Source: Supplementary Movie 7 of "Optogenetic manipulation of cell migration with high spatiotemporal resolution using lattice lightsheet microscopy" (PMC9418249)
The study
The authors adapt a lattice lightsheet microscope so that a positionable Bessel beam (488 nm) activates light-sensitive proteins in chosen parts of a living cell while a lattice lightsheet (about 560 nm) records the cell in 3D.

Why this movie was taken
It tests activation at chosen places within one cell. The cultured cell (U2OS, human osteosarcoma, according to the methods) expresses F-tractin-mCherry, which labels filamentous actin (shown in grey); CRY2 fused to a PI3K-binding motif (iSH); and CIBN anchored to the plasma membrane. Blue light makes CRY2 bind CIBN, bringing iSH to the membrane. Single panel, maximum intensity projection (XY'), one stack every 6 s; stack number and time in minutes are printed bottom left. Stimulation starts at stack 30 (about 3 min); earlier frames are the unstimulated control. A white cross marks the activation site, which the authors moved to a second position during the experiment. No scale bar is visible.

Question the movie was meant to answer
Does local light activation change the cell's edge or its filamentous actin, and if so where and when, relative to the cross?

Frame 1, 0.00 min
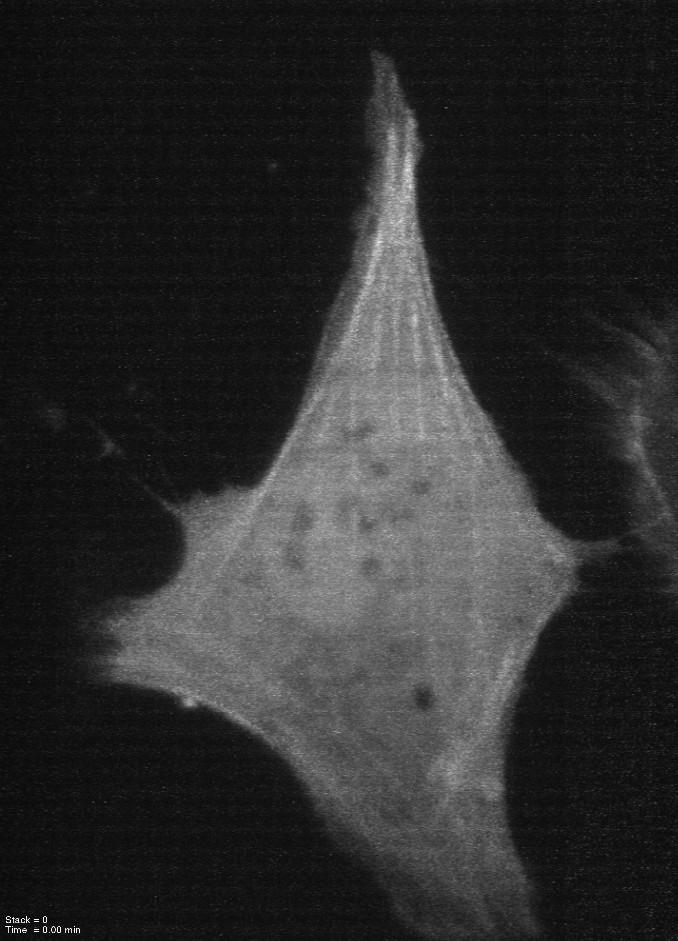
This cell is held in tension between a few anchored corners, and no activating light has yet been given. F-tractin-mCherry reports its filamentous actin: straight bundles, probably contractile stress fibres, converge into the long tapered arm, and further bundles line the inward-curving edges. Such concave edges are typical of actomyosin pulling between adhesions, though neither myosin nor adhesions are labelled. The diffuse signal across the thick cell body probably combines unbound reporter with fine cortical actin, summed through depth by the projection; the small dark spots are probably vesicles or other organelles that exclude it. A thin process extends from one side corner toward a neighbouring cell, and a fine strand on the opposite side may be a retraction fibre.

In the dark, CRY2-iSH should be mostly cytosolic. Blue light should dock it on membrane-anchored CIBN, bringing along endogenous PI3K, which makes the lipid PIP3. In other cells, PIP3 activates Rac through its exchange factors, and Arp2/3 then builds branched actin that pushes the edge outward as lamellipodia or ruffles. The experiment asks whether a local PI3K signal is enough to do this here. At present no edge shows a broad, actin-rich lamellipodium, so the smooth flanks give a quiet baseline, although one frame cannot reveal slow spontaneous movement.

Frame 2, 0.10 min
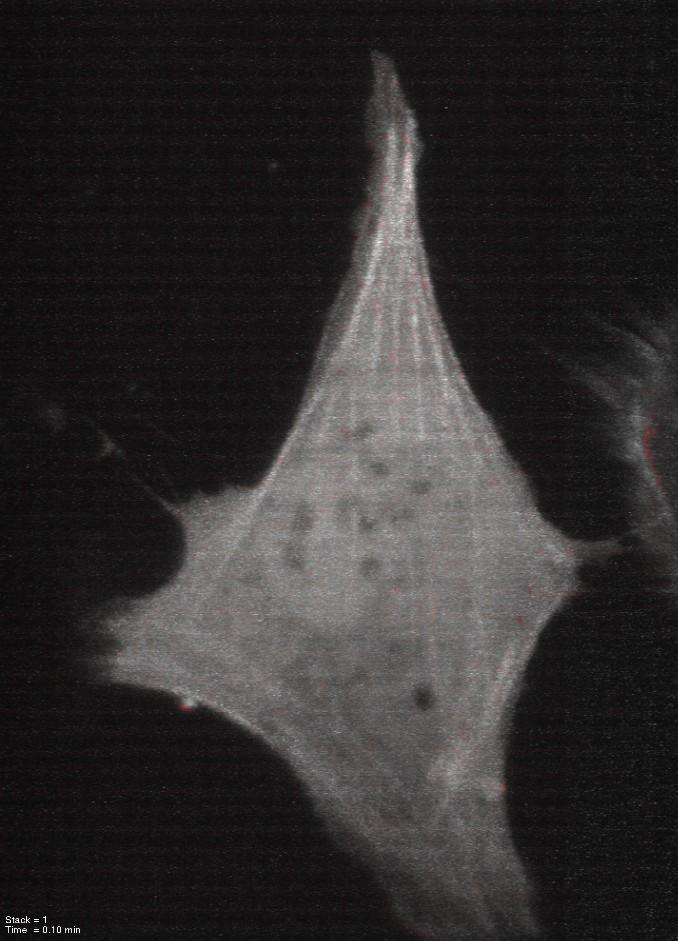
The unstimulated cell keeps its shape and its actin architecture over these six seconds. The F-tractin-labelled bundles in the tapered arm, the concave flanks and the thin process toward the neighbour all stay in place, as expected if contractile pull and anchorage are balanced. The dark spots that exclude the reporter also hold their positions, so if they are organelles, none is being carried quickly through the cell body.

The neighbour is less still: its bright edge already lies slightly farther from our cell in the newer stack, so it has begun to withdraw while the process still spans the space between them. For our own cell, stillness says little about slow movement. Lamellipodia in other cells typically advance a few micrometres per minute at most, so one six-second step would move an edge by only a few tenths of a micrometre. No activation cross is present yet, and the cell's own baseline remains quiet.

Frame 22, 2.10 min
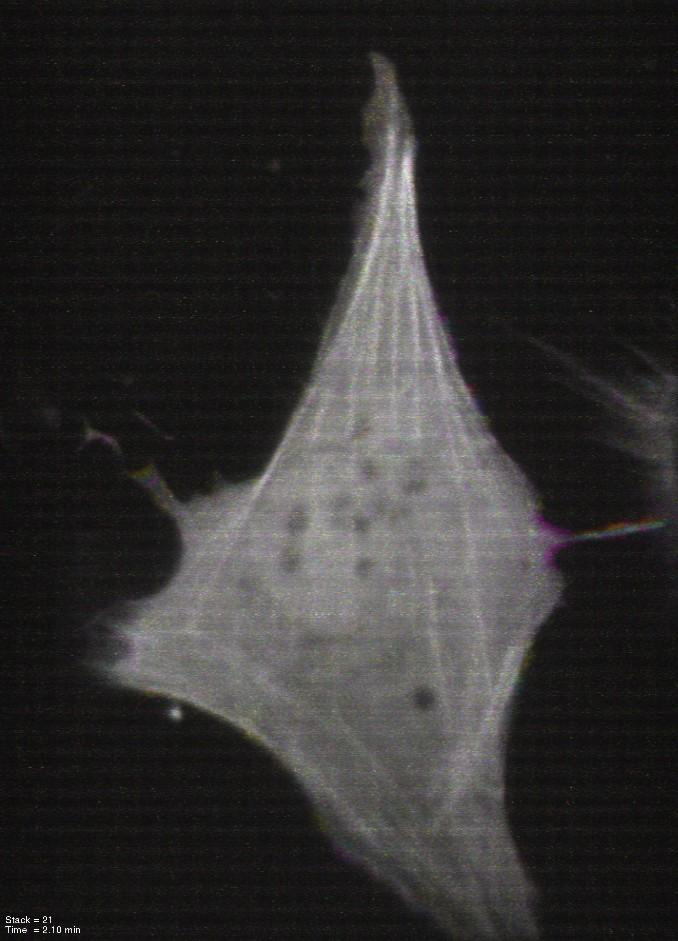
The cell is remodelling its side corners before any activating light, so the baseline is less quiet than my first notes suggested. The neighbour's edge withdraws over these two minutes, and the short, broad process toward it becomes a long, thin, straight thread. The cell's own corner draws inward around the thread's base, leaving a notch beside it, so the process is probably being stretched between two retreating edges. Filopodial growth is less likely, because the thread narrows as it lengthens.

On the opposite side, F-tractin-labelled material thickens the base of the fine strand, probably a small spontaneous protrusion using an old retraction fibre as a track. The main stress fibres keep their layout; they look crisper mostly because each frame now overlays five stacks, so I would not infer new actin assembly.

That overlay spans 24 seconds, so gained edge shows at once while withdrawn edge lingers. Any light response must exceed these spontaneous changes.

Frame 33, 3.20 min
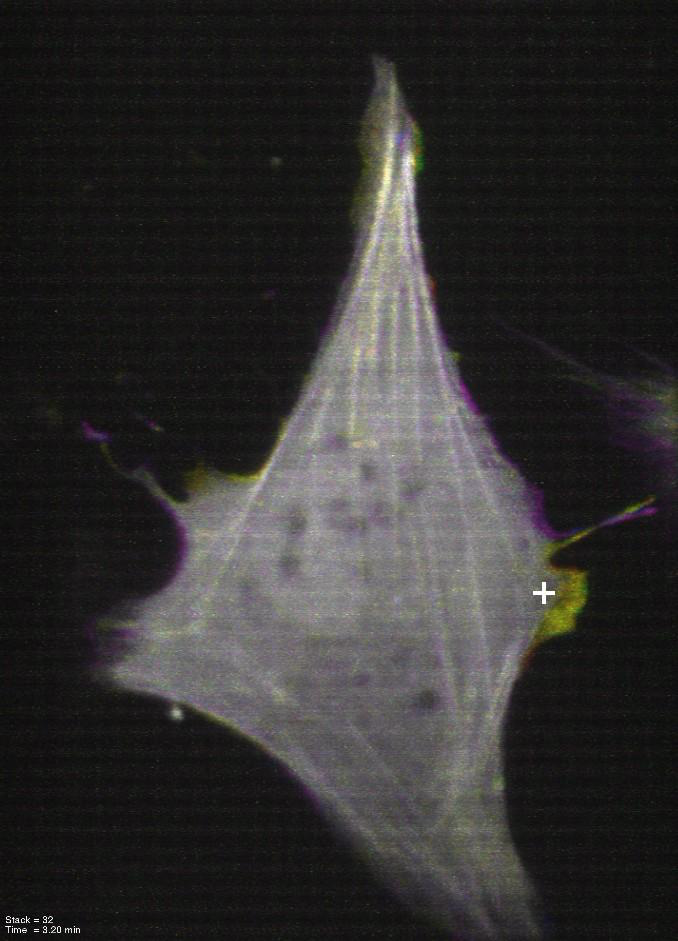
The cell has pushed out a broad F-tractin-positive sheet at the corner directly beside the cross, where the control showed only a smooth, angular edge that was slowly drawing back. Its shape and place fit a lamellipodium: light docks CRY2-iSH on membrane CIBN, and PI3K then probably drives Rac and Arp2/3 to build branched actin, though none of these steps is labelled.

The onset itself is hidden. The sheet is absent at 2.90 min, full-sized when the cross appears at 3.00, and no larger by 3.20. The unlit neighbour's withdrawal also jumps several-fold in that one step, and the cell's whole outline changes nearly five times more than usual, so time is almost certainly missing between these two stacks. In other cells a similar switch takes about 7 s just to half-fill the membrane (PMC3737352), which leaves little time for a whole sheet within 6 s. Smaller fringes also appear at the arm tip and on the opposite shoulder, the thread swings away, and the flank on its arm side draws inward, so the change is strongest at the cross but not exclusive to it. Stress fibres largely keep their layout.

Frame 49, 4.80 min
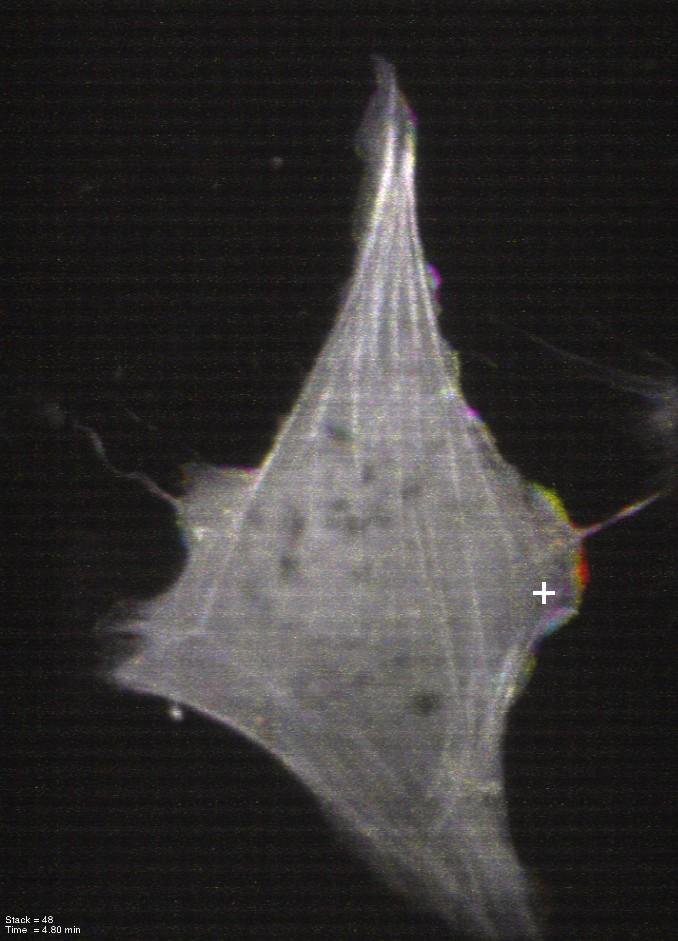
The light-exposed corner folds its sheet back and re-forms it, while protrusion spreads sideways. The F-tractin-positive sheet loses its lobe away from the thread by about 3.5 min, while actin fills the notch between sheet and thread. Bright patches then flicker inside the sheet around 3.6 to 3.9 min, probably ruffles where the thin edge folds upward, although a projection cannot show height. By 4.2 to 4.4 min the sheet has drawn back to a nearly straight edge, and it then pushes out again. The flank on the thread's arm side, which had drawn inward, recovers from about 4.0 and bulges from 4.5. By 4.80 min one rounded front spans both sides of the thread and has carried its base outward.

This turnover beside a fixed cross suggests a sustained local drive, with the active edge moving along the membrane. Membrane-bound iSH or PIP3 may diffuse sideways, or actin feedback may propagate the protrusion; in neurons, lamellipodia raised by a similar switch also moved away from the lit spot (PMC3737352). Small bumps come and go along the arm's same-side flank, so activity is not strictly confined. The main stress fibres persist, arguing against wholesale cytoskeletal reorganisation.

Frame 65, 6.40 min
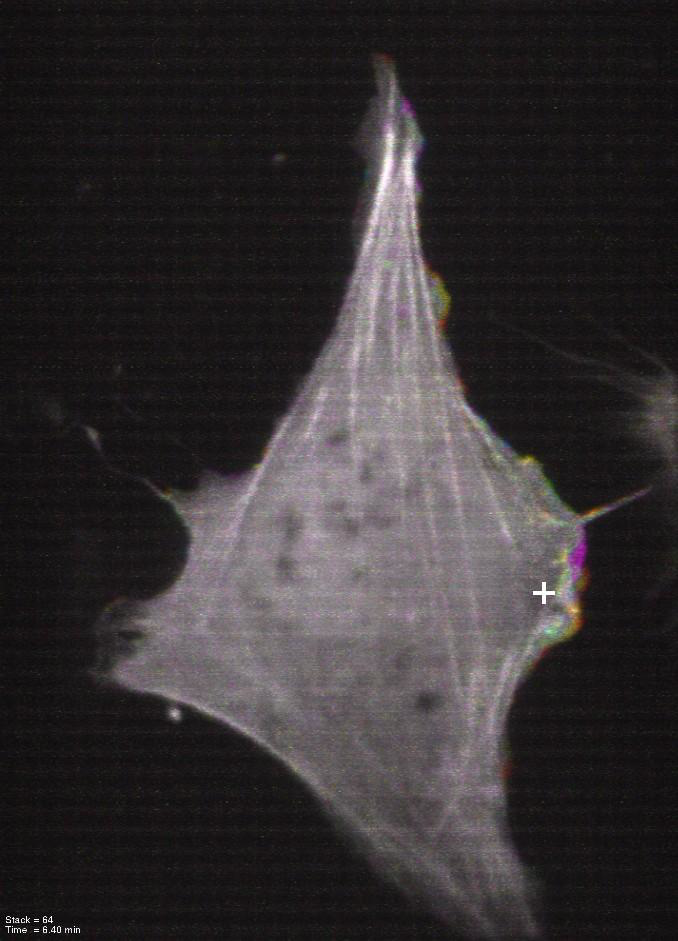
The light-exposed corner keeps cycling beside the cross, while the flank on the thread's arm side gains ground and holds it. That flank's bulge flattens by about 5.2 min as F-tractin brightens in a narrow band beside the thread. Protrusion then shifts past the cross, rebuilding the lobe away from the thread by about 5.6, but this edge folds back by 5.9. The arm-side flank meanwhile pushes out again from about 5.5 and still holds this gain at 6.40. The lateral spread therefore lasts better than the protrusion at the cross itself.

From about 5.7 min F-tractin brightens in a folded band just inside the edge beside the cross, probably ruffles: actin keeps polymerising, but the sheet may adhere too weakly to hold its advance. Myosin pull could also drag it back. Straight bundles near this corner become more distinct, perhaps through tension.

Activity also rises elsewhere: a pointed lobe grows and shrinks on the arm's same-side flank between about 5.0 and 5.6 min, a rounder one follows from 6.1, and a thin looped fringe appears at the far corner. Since the cross has not moved, these could reflect stray activation, spreading signal or spontaneous ruffling.

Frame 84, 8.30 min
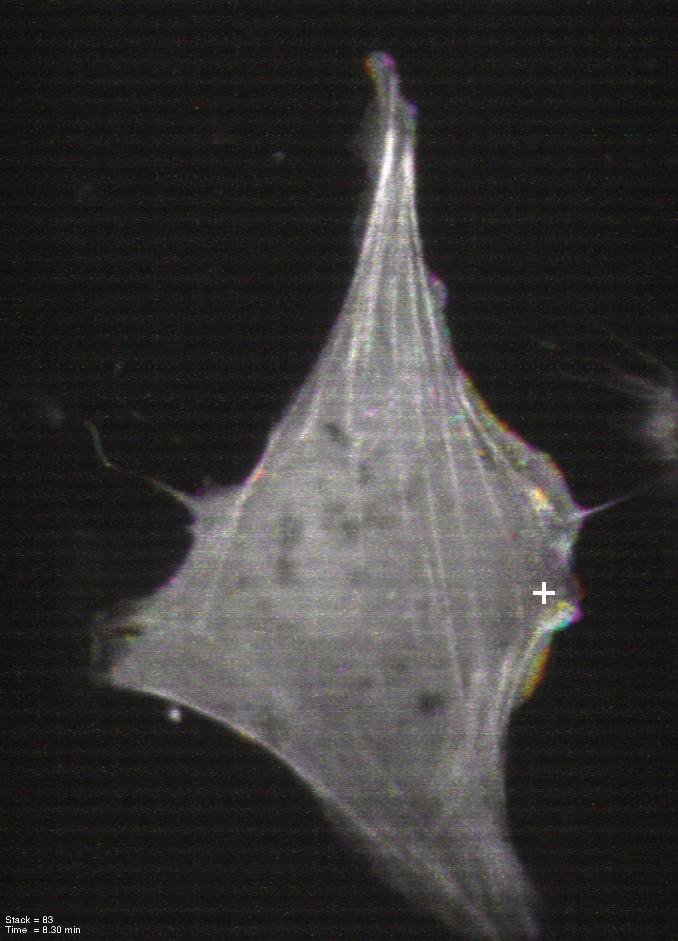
The cell now protrudes on both sides of the illuminated corner, while the edge nearest the cross folds and then draws back. The lobe there is broad at 6.5 to 6.7 min and again at about 7.0; from 7.1 F-tractin condenses into a bright patch between cross and thread, most compact at about 7.5. By 7.8 it has largely dispersed, and by 8.0 to 8.2 the edge beside the cross is thin and indented. This is probably a ruffle folding and collapsing: actin assembled, but weak adhesion or myosin pull let the sheet fall back.

From about 7.2 min the flank on the thread's arm side fills out into a smooth convex sheet, and from about 8.0 a fringe emerges along the concave flank on the other side of the cross. With the cross fixed, PIP3 or Rac activity may be spreading sideways while the centre becomes temporarily less responsive, though neither is labelled. The arm's large lobe collapses by about 6.9, but smaller ones rise at about 7.2 and 7.9, so distant activity recurs rather than simply fading. The main stress fibres persist.

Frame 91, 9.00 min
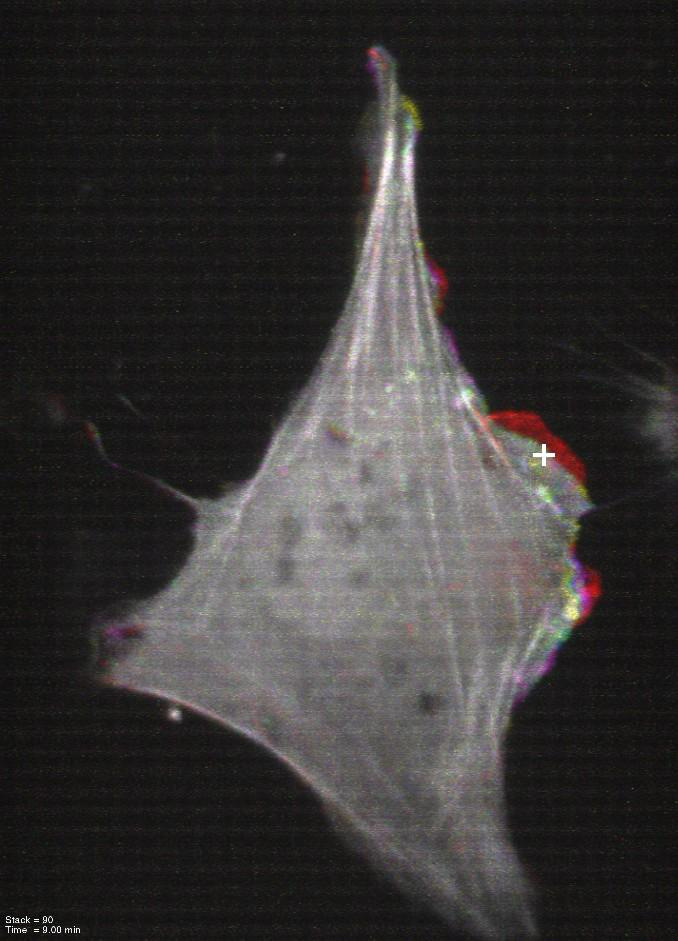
The cell restarts protrusion at its first illuminated site, then shows a much larger sheet where the light is moved. From about 8.3 min the indented edge beside the first cross pushes out again, and by 8.8 to 8.9 its F-tractin-rich lobe has joined the fringe along the concave flank into one long, low front. The earlier withdrawal was therefore brief, consistent with a short refractory phase or simply a ruffle cycle.

At 9.00 the cross sits on the flank on the thread's arm side, and a broad sheet extends beyond it. That flank had already been gaining ground for several minutes, so light probably amplified and widened existing protrusion. The sheet appears whole in one step while the unlit neighbour's edge also jumps back, so time is again almost certainly missing from the recording, as at 3 min. Across the same gap the cell loses the fringe on the concave flank and the pointed edge at the thread's base, while a compact lobe beside the old cross reaches farther and a bump grows on the arm. It has therefore redistributed its protrusions, not simply added one. The thread fades before the gap, perhaps thinning under stretch; the main stress fibres persist.

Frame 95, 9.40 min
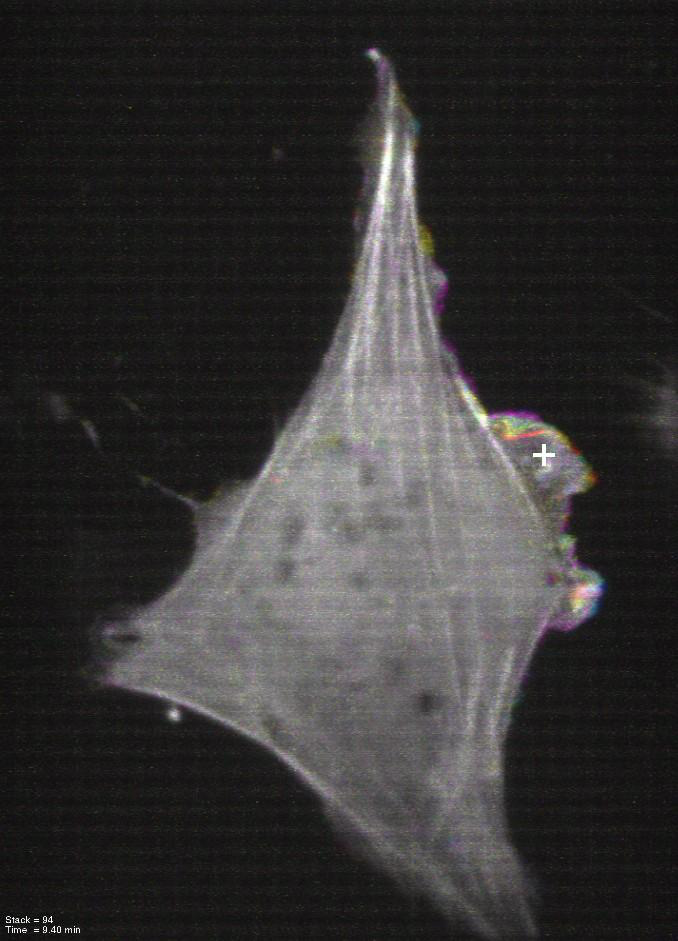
The cell already folds part of its new sheet at the second cross while the sheet's outer corner edges forward. The rim toward the arm falls back between about 9.1 and 9.4 min as F-tractin gathers into curved bands from 9.2 and a sharp arc by 9.40, probably ruffles: assembly continues although net advance there has reversed.

At the first site, no longer lit, the compact lobe reaches farthest at about 9.1 and then draws back slightly while its actin brightens. In other cells carrying a similar switch, PIP3 took about ten minutes to return to baseline after a light pulse (PMC3737352), so residual signal could sustain this lobe, though spontaneous ruffling could too; none of these signals is labelled. The thread-base point and the concave-flank fringe seem to fade here only because the overlay retains older stacks; both had gone by 9.00, so I would not read their loss as a gradual response to this light.

The main stress fibres persist, and a bright bundle along the sheet's base probably marks the former contractile edge.

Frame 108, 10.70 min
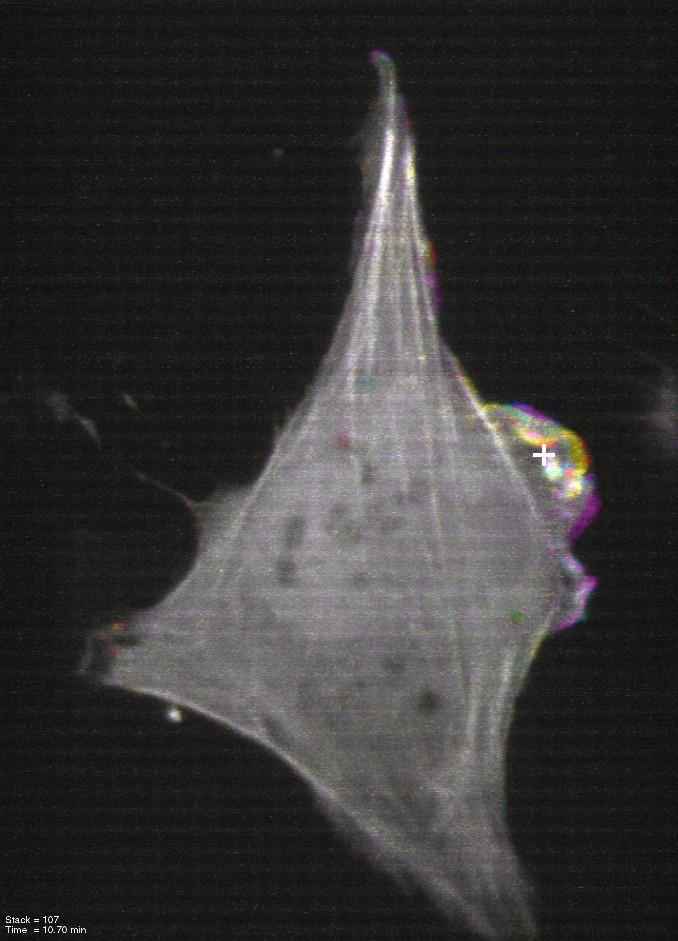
The cell keeps its illuminated sheet by repeatedly rebuilding the edge rather than advancing steadily. Around the second cross, the rim toward the arm stays folded until about 9.9 min, with F-tractin packed in a bright band. A fresh rounded rim pushes out between about 10.0 and 10.4, leaving the band inside, where it drifts inward and breaks into bright patches beside the cross. By 10.7 this rim is folding in again and actin is gathering around the cross. The sequence fits ruffles detaching from the edge and moving rearward while Arp2/3, probably under continuing PI3K-Rac drive, builds new branched actin ahead of them.

The sheet also widens toward the first site from about 9.6 to 10.2 min, then loses part of that margin by 10.6, so the sideways gain is partly temporary.

The first site remains active without its light: its lobe shrinks by 9.7, extends again at about 10.0, brightens along its edge by 10.3, then recedes. Residual signal, spread from the new site or spontaneous ruffling could sustain this. A looped fringe also extends at the far corner, well away from the light, while the main stress fibres persist.

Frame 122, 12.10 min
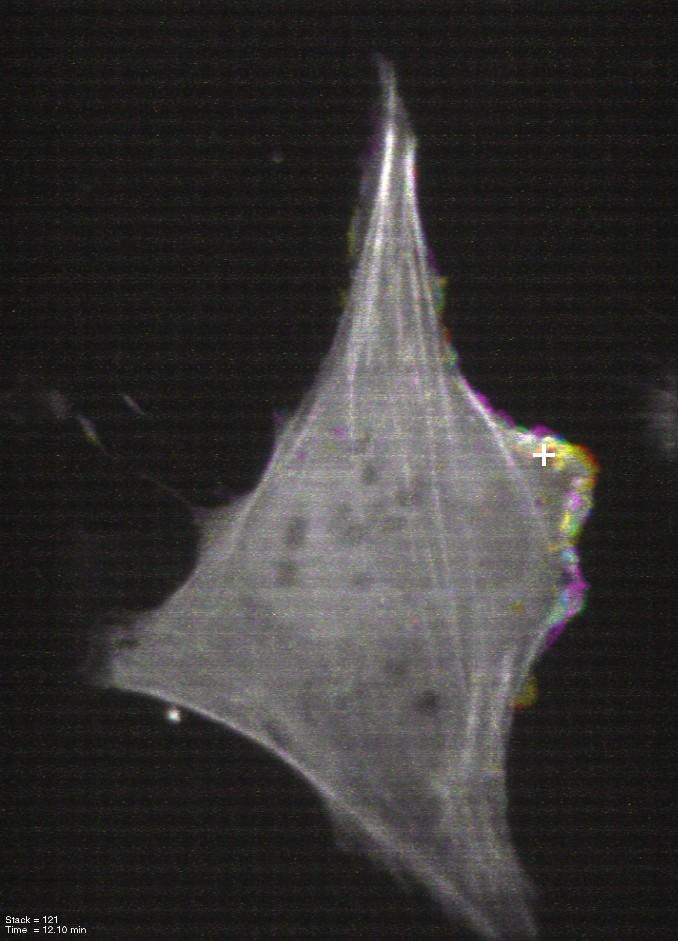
The cell folds much of its illuminated sheet back, then rebuilds its outer edge without regaining the lost part toward the arm. The rim there draws in from about 10.7 min, and F-tractin packs into a dense, crumpled mass around the second cross, brightest at 10.9 to 11.0. This mass shrinks and dims between 11.1 and 11.6, probably as ruffles collapse inward through weak adhesion or myosin pull. From about 11.7 the edge beyond the cross pushes out again, and by 12.10 it forms an angular corner, consistent with continuing PI3K-Rac drive, although neither is labelled.

The first site again outlasts its light: its lobe extends to a peak at about 11.2, sharpens as it falls back, and is flat by about 11.8. A chain of small ruffles now links the two sites across a shallower notch, so spreading signal or shared actin feedback seems plausible. Small bumps along both sides of the arm and on the concave flank show that ruffling is not confined to the light, while the far corner's looped fringe fades and the main stress fibres persist.

